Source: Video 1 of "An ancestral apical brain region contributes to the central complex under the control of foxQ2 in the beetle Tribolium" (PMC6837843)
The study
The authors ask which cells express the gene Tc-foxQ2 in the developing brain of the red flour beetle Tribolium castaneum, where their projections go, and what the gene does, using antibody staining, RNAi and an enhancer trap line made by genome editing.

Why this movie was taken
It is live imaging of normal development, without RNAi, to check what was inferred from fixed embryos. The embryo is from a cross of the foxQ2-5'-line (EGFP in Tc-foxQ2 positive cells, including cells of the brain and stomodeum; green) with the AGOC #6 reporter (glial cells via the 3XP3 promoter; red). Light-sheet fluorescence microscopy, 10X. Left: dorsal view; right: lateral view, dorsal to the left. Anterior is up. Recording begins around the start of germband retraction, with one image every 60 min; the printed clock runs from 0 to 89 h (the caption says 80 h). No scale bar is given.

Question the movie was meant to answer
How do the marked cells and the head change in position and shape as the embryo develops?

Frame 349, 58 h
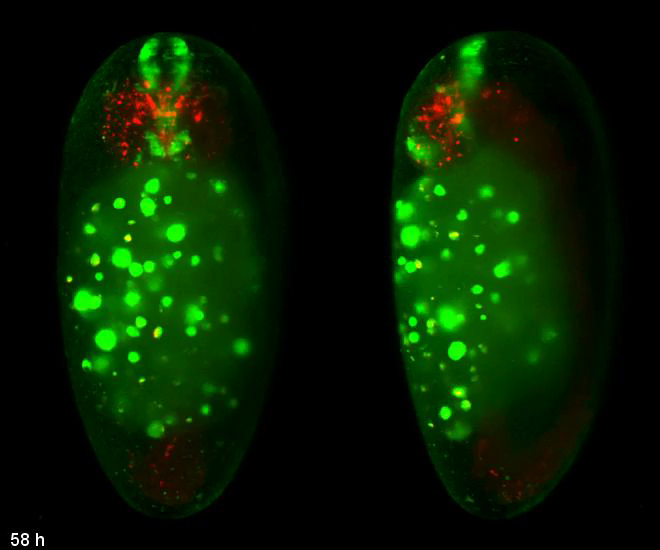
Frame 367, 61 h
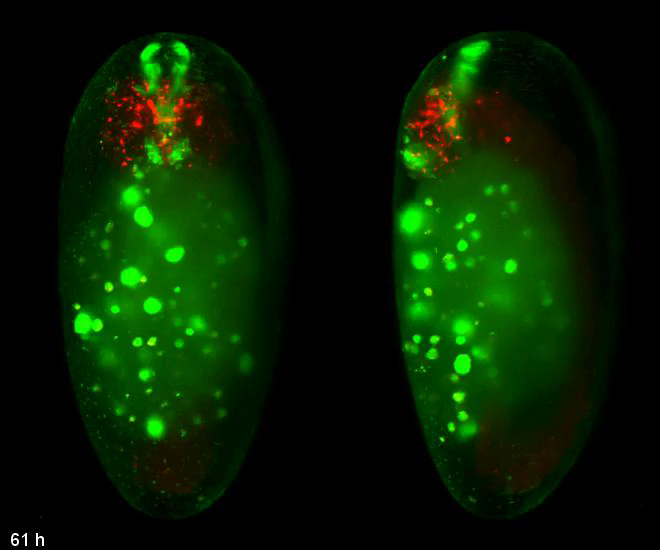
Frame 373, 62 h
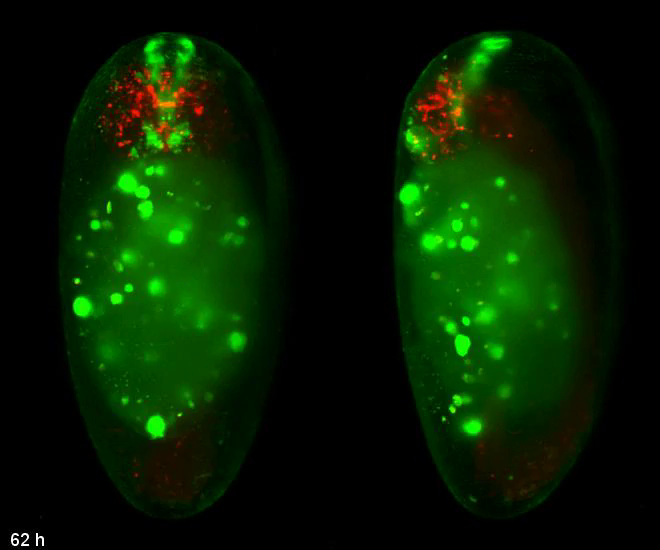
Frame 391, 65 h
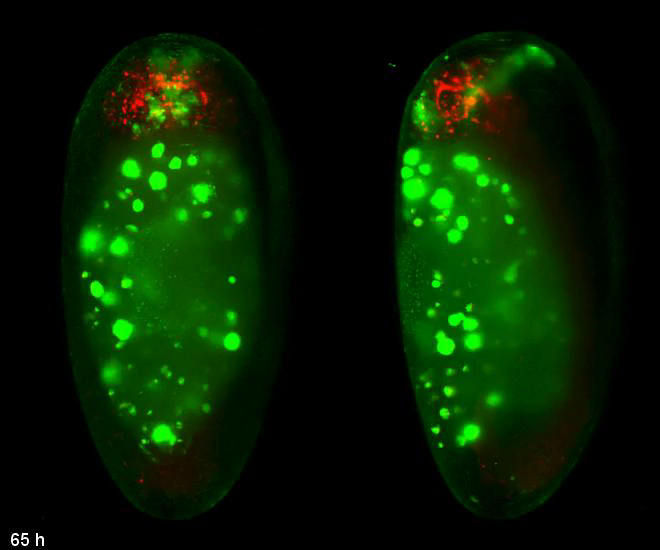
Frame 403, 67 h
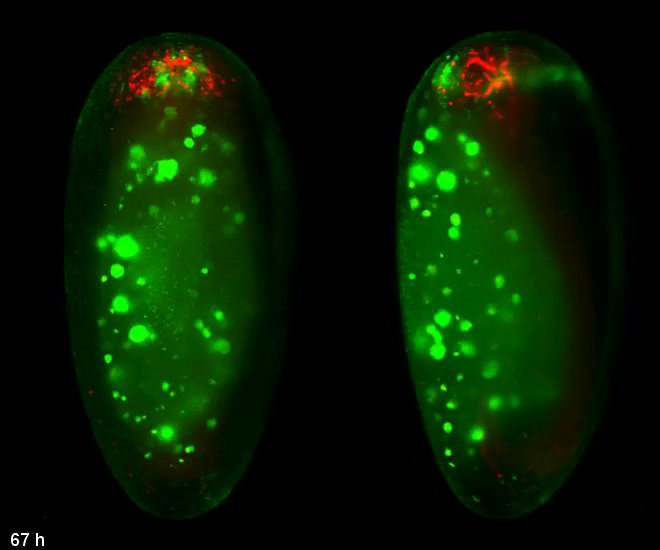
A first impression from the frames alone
The head and front yolk are pushed rearward and recoil just before the head starts its ventral rotation. Seen: between 60 and 61 h the rear foxQ2-positive groups, nearby glia and many front yolk bodies move rearward. By 62 h they have come back, and from about 63 h the head tips ventrally without pause until about 70 h. Established: Tribolium extraembryonic membranes rupture and withdraw before dorsal closure. Inference: intact membranes may hold the head against rotation and release it on rupture, so head rotation would be mechanically gated rather than purely tissue-autonomous. The order is clear, the cause untested.

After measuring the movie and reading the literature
Beetle head jerks back as membranes peel off
In both of the two beetle-embryo films examined the brain moves about 11-17 micrometres backward in one hourly image and springs back by the next, probably because the contracting outer membranes slide over the head at that time, but the cause was not tested.

The cause of this event could not be tested: there is no membrane marker, no perturbation and one image per hour. The movement itself is secure in 2 of 2 films.

Late in development the beetle embryo sheds two membranes, amnion and serosa, which open under the head and are peeled back by the contracting serosa. At about the same age the head tips ventrally. The first reader saw the head lurch backward before tipping and suggested the membranes hold it until they rupture.

Between 60 and 61 h the brain glia moved back 6 px and the rear foxQ2 groups about 10; by 62 h they had come forward 14 and 17, past their start. In the preceding 40 h no hourly step exceeded 3 px. The eggshell stayed within 1 px, the rear pole was still and displacement grew toward the back of the head, so drift is excluded. The brain rocked 5 degrees dorsally, then 10 ventrally. In Video 2 the brain cluster went back 57 px and returned 54, with no overshoot and the shell still.

The best clue to cause is in Video 2 alone: bright puncta behind the brain number 41 on the lurch image against 3-7 before and 0-5 in the next five, rising again to 20 later, while those on the anterior flank halve for good. In the main movie puncta gather in a dorsal patch from 62 h, as a condensing serosa would, but flank and polar counts show no clear sweep. I infer, at about 70%, that the membrane edge was sliding off the head and squeezing it rearward. A push from the yolk remains possible.

Hilbrant and colleagues (PMC4786423) showed that the withdrawing edge squeezes and snaps over the abdomen, and that with rupture blocked the serosa displaces the head. What may be new is the wild-type head push with recoil; I read passages, not their videos. The source paper reports the rotation but, in what I read, not the lurch; Figure 6 has no 61 h panel.

The gating idea fares worse. The labrum/stomodeum rod drifted ventrally from 40 h and sped up at 59-60 h, before the lurch (1 of 1 side view). Both films pause after the recoil. Ventral flexure persists without a serosa, though an amnion remains. In its favour, forward movement follows the lurch in both films. Minute-scale imaging with a membrane marker, and timing of brain rotation in rupture-blocked embryos, would decide.

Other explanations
1. First reader's mechanical gate: intact membranes hold the head and rupture releases its rotation. About 12%. The tests it needs (membrane marker at minute scale; early cutting or delayed rupture) cannot be run here. For: forward movement follows the squeeze in 2 of 2 films, whole-brain rotation in the 1 film with a side view; Tc-zen2 RNAi, which blocks rupture, leaves the head displaced from the anterior pole. Against: labrum/stomodeum tipping speeds up at 59-60 h, before the lurch, in 1 of 1 film testable; after recoil both films pause rather than release at once (Video 2: +5, -1 px, then -28; main: +2.5 deg at 62-63 h); ventral flexure is kept in serosa-less Tc-zen1 RNAi embryos, which argues against a serosa-specific gate, not an amniotic one. The early tipping could itself reflect the first opening under the head, so order alone cannot decide.
2. Yolk contraction pushing the head without membranes. About 12%. For: rhythmic undulations are described in early dorsal closure; front yolk moves more than the head. Against: one event per film, largest baseline head step 3 px, and coincidence with the puncta in Video 2.
3. Embryo drift, stage jump or splice. Under 2%. Shell and pole still, graded displacement, repeats.
4. Muscle twitch. About 3%. Published twitching starts at about 59.7 h after egg lay, later than rupture at 52.1 h; single images cannot exclude it.

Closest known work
Nearest: PMC4786423 (Hilbrant 2016, opened in part). Same: species and event, anterior-ventral rupture, serosa-driven withdrawal, abdomen squeezed off the shell and then snapped over; with rupture blocked, serosal contraction displaces the head. Left as new: a backward push of the wild-type head with recoil, and its timing against head tipping, neither of which is in the passages I read; its videos could not be viewed and may show it.
PMC3828757 (Panfilio 2013, opened in part): rupture under the head, ventral flexure linked to head lobe morphogenesis and kept without a serosa; no head recoil in passages read.
PMC4117572 (Koelzer 2014, opened in part): rupture at 52.1 h; no head push in passages read.
PMC7536231 (opened in part): Tc-zen2 needed for withdrawal; no head kinematics in passages read.
PMC11274815 (opened in part): head passages concern earlier stages.
PMC12705995 (search result only): light-sheet datasets where this could be checked.

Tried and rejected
Raw puncta counts by band or flank were dominated by glia, yolk rims and static shell texture; the a check behind-brain count rose only from 37 to 60 at the lurch, and reached 52-55 again at steps 56-59. Subtracting a temporal median sharpened this in Video 2 but not for the anterior flank or posterior pole of the main movie, so the main-movie sweep is by eye plus the dorsal-mid count. Local texture matching of the main-movie shell gave NCC near 1 with jumps on featureless patches and was ignored in favour of the outline. Rod orientation after 64 h was dropped because segmentation switched object. Mid-yolk shifts have low NCC because bodies appear and vanish. Video 2 matches after step 54 hit search limits or low NCC and were not used.

